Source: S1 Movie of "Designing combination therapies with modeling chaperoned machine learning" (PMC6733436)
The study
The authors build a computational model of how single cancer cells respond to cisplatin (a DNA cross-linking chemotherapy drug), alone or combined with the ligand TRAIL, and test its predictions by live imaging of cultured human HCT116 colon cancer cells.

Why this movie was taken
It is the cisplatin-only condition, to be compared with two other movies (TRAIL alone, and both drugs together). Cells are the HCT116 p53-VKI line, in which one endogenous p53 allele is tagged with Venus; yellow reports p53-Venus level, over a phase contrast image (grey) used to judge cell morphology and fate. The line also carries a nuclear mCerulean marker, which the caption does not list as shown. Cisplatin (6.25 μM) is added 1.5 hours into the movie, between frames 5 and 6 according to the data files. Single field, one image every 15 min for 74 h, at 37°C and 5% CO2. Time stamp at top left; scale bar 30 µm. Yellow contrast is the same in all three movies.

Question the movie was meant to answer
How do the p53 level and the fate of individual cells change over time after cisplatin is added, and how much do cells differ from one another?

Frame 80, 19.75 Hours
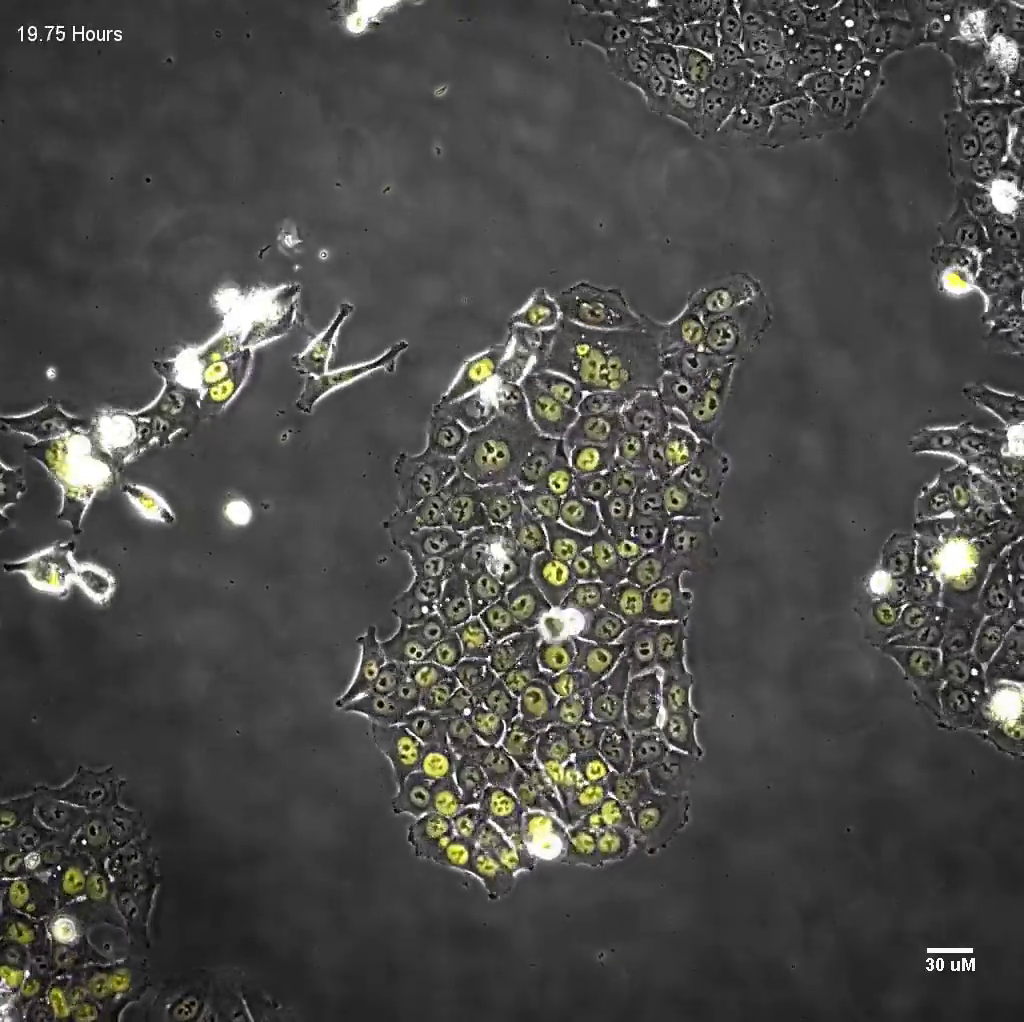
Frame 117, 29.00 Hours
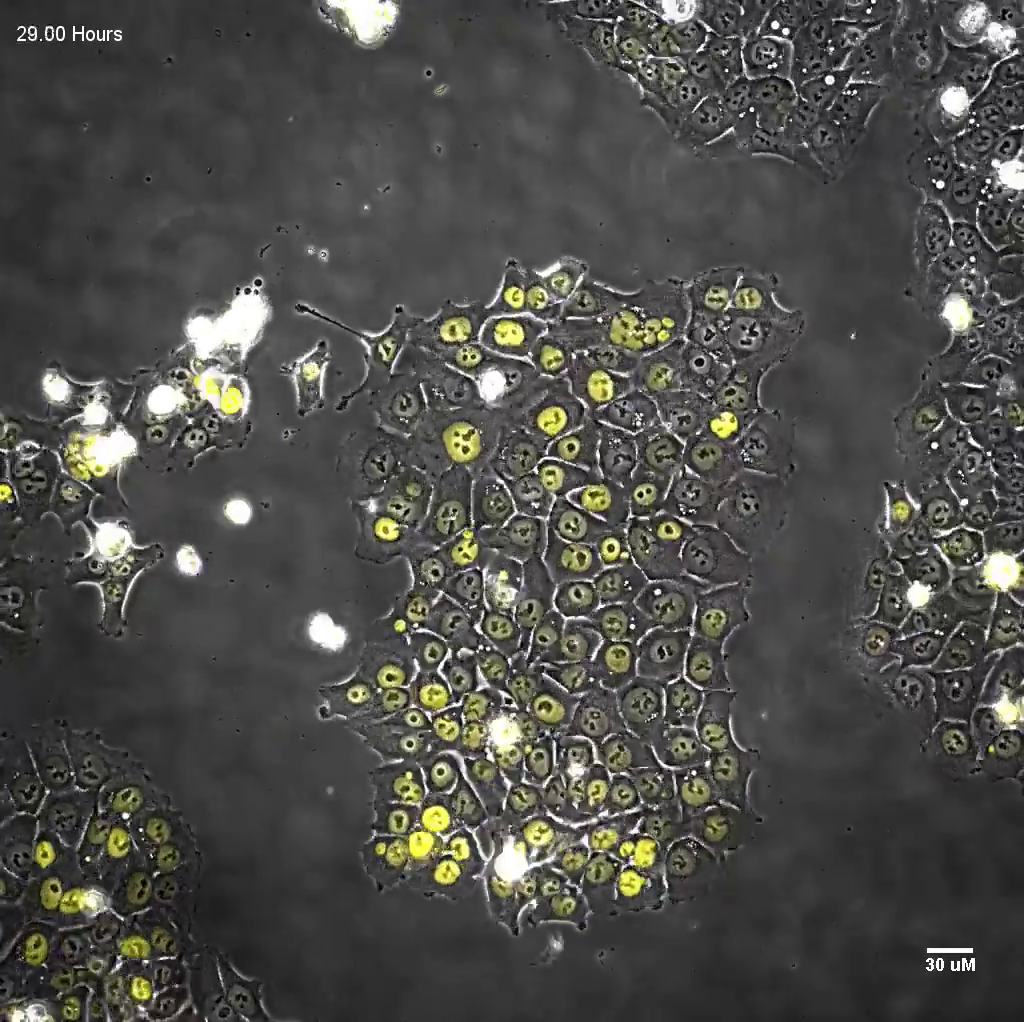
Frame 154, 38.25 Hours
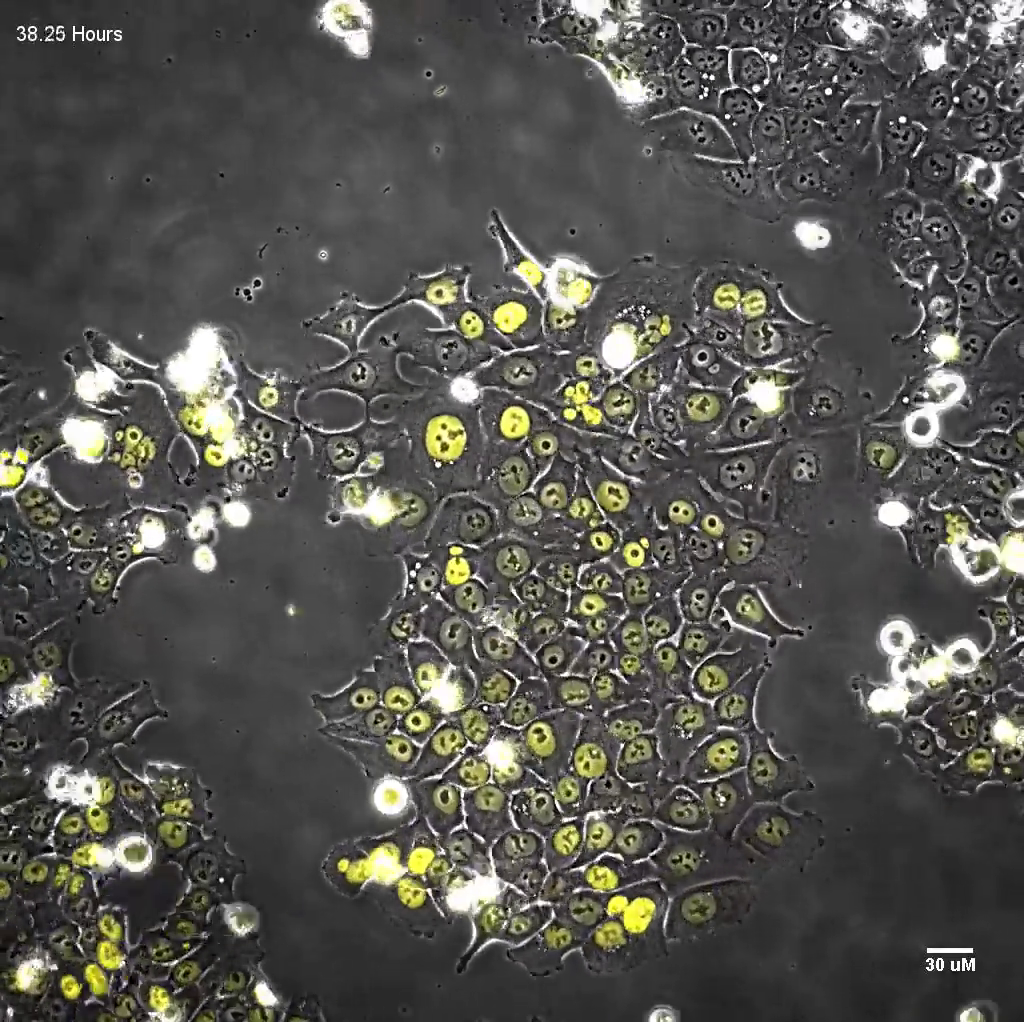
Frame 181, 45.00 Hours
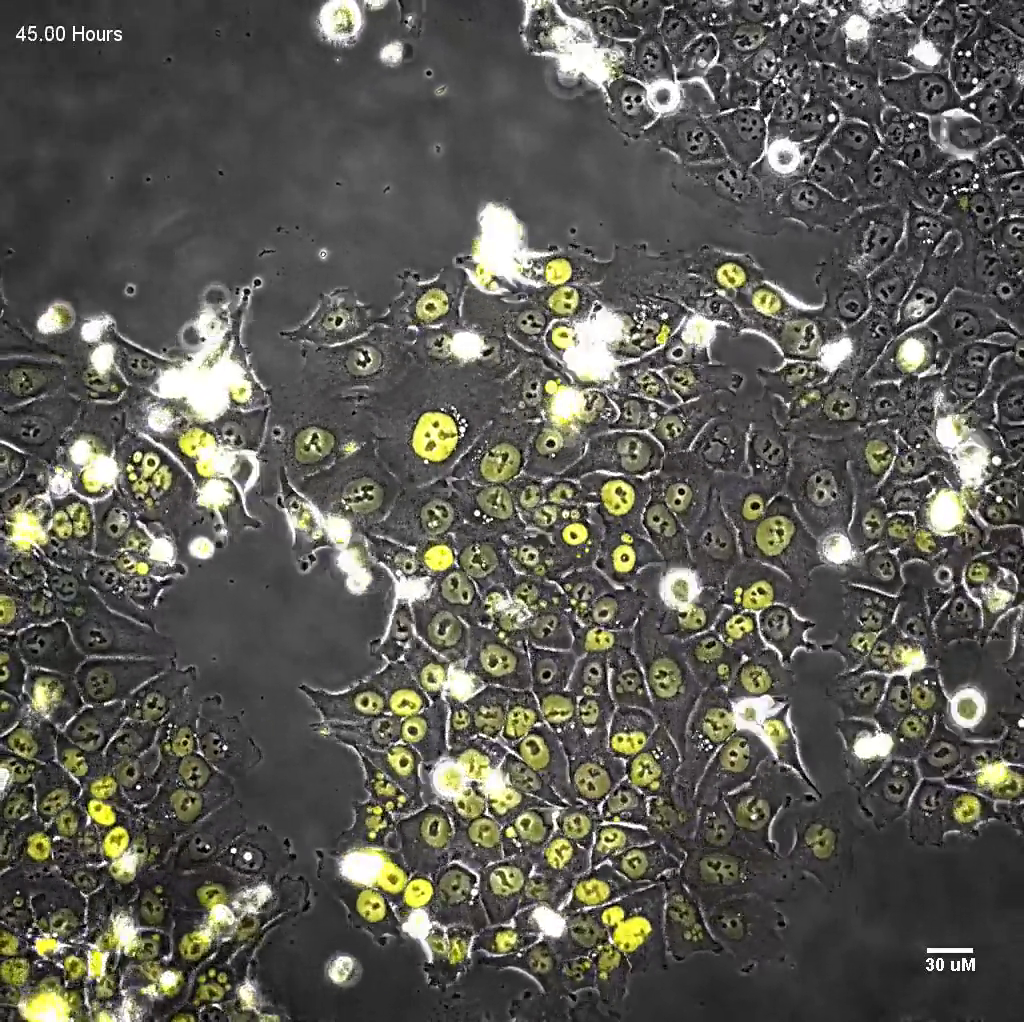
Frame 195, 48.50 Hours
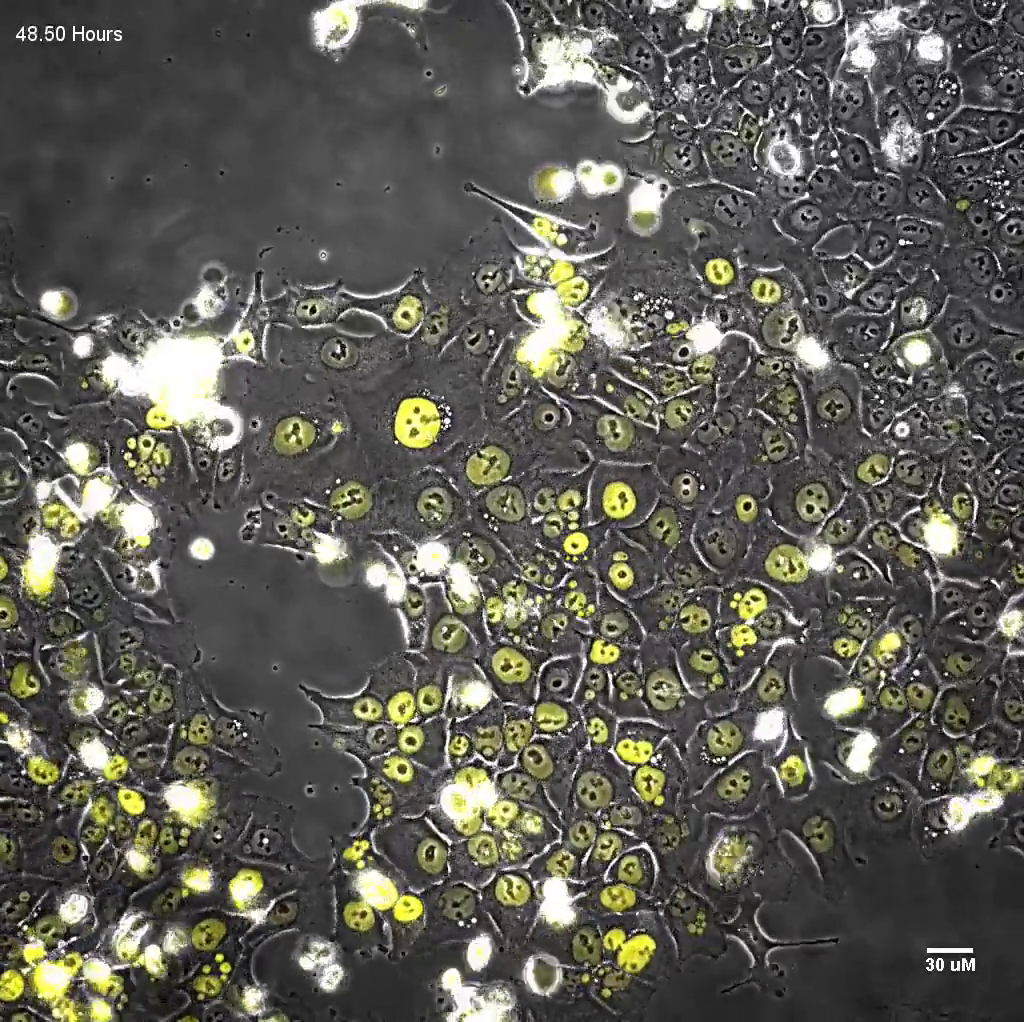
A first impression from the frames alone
A cell with a shattered, p53-positive nucleus survives for more than 50 h and loses p53 unevenly among its nuclear bodies. Seen: a cluster of many p53-Venus-positive bodies is present by about 19 h and can be followed in almost the same place to 74 h. It stays flat once clear of glare and is not seen to round again in the sampled frames. From about 60 h most of the larger bodies fade to grey, while one or a few small bodies in the same cluster stay bright. Known: micronuclei often have defective envelopes, import and proteostasis. Inference: bodies sharing one cytoplasm are controlling p53 separately, perhaps because MDM2, proteasomes or export factors are missing from some. It also shows that gross nuclear fragmentation with p53 on need not kill within two days.

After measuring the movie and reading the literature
Some small nuclear fragments keep p53 longer
In three closely measured cancer cells with a broken-up nucleus, the tumour-suppressor protein p53 faded from the large nuclear pieces while at least one small round piece beside them kept it or gained more; in one of the three the large piece later regained it.

What is missing comes first: this is a composite movie, so mCerulean, import, rupture, MDM2 and the proteasome could not be examined. The cause of what follows is untested.

Late in these movies some cancer cells have a nucleus broken into several bodies. The first reader picked one and said that its bodies lose p53 unevenly while the cell lives on. The pixels bear this out. The cell emerges from glare at about 17 h, and from 37 to 74 h its bodies keep their places in one flat cytoplasm. Three of three large sites fade from 68-86 to 12-17 on the yellow index by 64 h. None of three small bodies fades in step: one rises from 43 to 112, one holds near 45, one climbs from 6 to 95 and then falls to 41. A grey body stays near background. Opposite trends in the same frames rule out whole-field bleaching and display scaling.

Two further cells measured by hand agree, making three of three, but all were picked because they looked uneven. One is a neighbour with a bright micronucleus beside a nearly grey nucleus. The other, in the combination movie, has a nucleus that drops from 94 to 22 in five hours and recovers to 164 while one micronucleus beside it goes 129, 158, 202, with growing saturation. A fourth was judged by eye.

Against a general rule: the multinucleate cell in the TRAIL movie has similar bodies; one neighbour in the combination movie has nucleus and micronuclei bright together; a second micronucleus in the recovering cell looks dimmer during the dip; and an automated screen found the small body clearly brighter in 2 of 62 pairs. The screen missed the known cells, so it gives no frequency, and neither do I.

The best reading is that p53 is set partly separately in different bodies of these three cells. Slow removal, or binding to damaged chromatin, would fit the bright bodies; failed import or rupture would fit the grey one. Both are inference. Aggregates or engulfed debris remain the main rival.

The source paper gives one p53 value per cell and, in its text, Fig 4 and the data description, does not mention this. The nearest paper opened reports uneven p21-GFP across compartments of multinucleated cells. Survival of micronucleated or multinucleated cells is known from abstracts. What is left as new is p53 itself behaving this way in three cells, and one nuclear fall and recovery that a micronucleus did not share.

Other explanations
1. Aggregated p53-Venus, or condensed, dead or engulfed material in the small bodies (about 15-20%). For: smooth, often saturated, no visible nucleoli, much debris in the field. Against: A, B and G lie inside the nuclear cluster for hours, G rises and falls, and the S3 nucleus and micronucleus end bright together.
2. Overlapping cells (about 5% for the target after frame 148; about 15% for the second S1 cell). For: crowding, and at frame 297 the companion nucleus of the second S1 cell was placed well away from the micronucleus, so the last pair may not be the same pair. Against: fixed arrangement for 37 h in one outline; in S3 the micronucleus moves with its nucleus.
3. Autofluorescence or phase brightness (about 3%). Against: the index subtracts blue; white granules beside the S3 nucleus stay white.
4. Focus, thickness or volume (about 7%). Flattening dilutes large nuclei and this was not measured. Against: by eye the S3 nucleus changes little in size while its signal falls about 4-fold in 5 h and then rises about 7-fold.
5. Whole-field bleaching or display scaling: excluded by opposite trends in the same frames.
Survival: this one cell is visible for about 57 h with a fragmented p53-positive nucleus. That is n=1, may predate the drug, and such survival is already reported.

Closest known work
Nearest, opened: PMC8035210. RPE1 cells after CENP-E inhibition: p21-GFP accumulates at variable rate and amount across compartments of multinucleated cells (n=3 cells), and RNA Pol II activity varies with compartment size. Same: live, compartment-specific level of a p53-pathway protein within one cell. Different: p21 not p53, 14 h live, described as a steady rise; p53 only by blot in the passages read. Left as new: p53 itself, followed for tens of hours, falling in large bodies while a small one keeps it (3 cells), and one fall-and-recovery not shared by a micronucleus (1 cell).
PMC8080619, passages opened: review of fragile micronuclear envelopes and defective pore assembly/import; no p53 or proteasome retention in the passages returned.
Abstracts only: PMC7502055, most etoposide-induced micronuclei persist over up to 96 h of imaging; PMC5343895, multinucleated giant cells stay viable after radiation; PMC8605325, micronucleus size correlates with lamin B1 and pore density.

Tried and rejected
Automated pairing of small yellow bodies with the nearest large yellow nucleus: 2 of 62 pairs above 1.3, medians 0.62-0.98. It missed the known cells because it needs a yellow partner, so it is reported as unfavourable but not decisive. A blob gallery found more small bright bodies, many mixed with glare and debris, so no frequency is quoted. A link between p53 retention and absence of nucleoli was considered and dropped as a claim: seen by eye only, and confounded with size. Tracing the target before frame 66 failed because of glare. Bleaching, drift and repeated frames were considered and rejected.

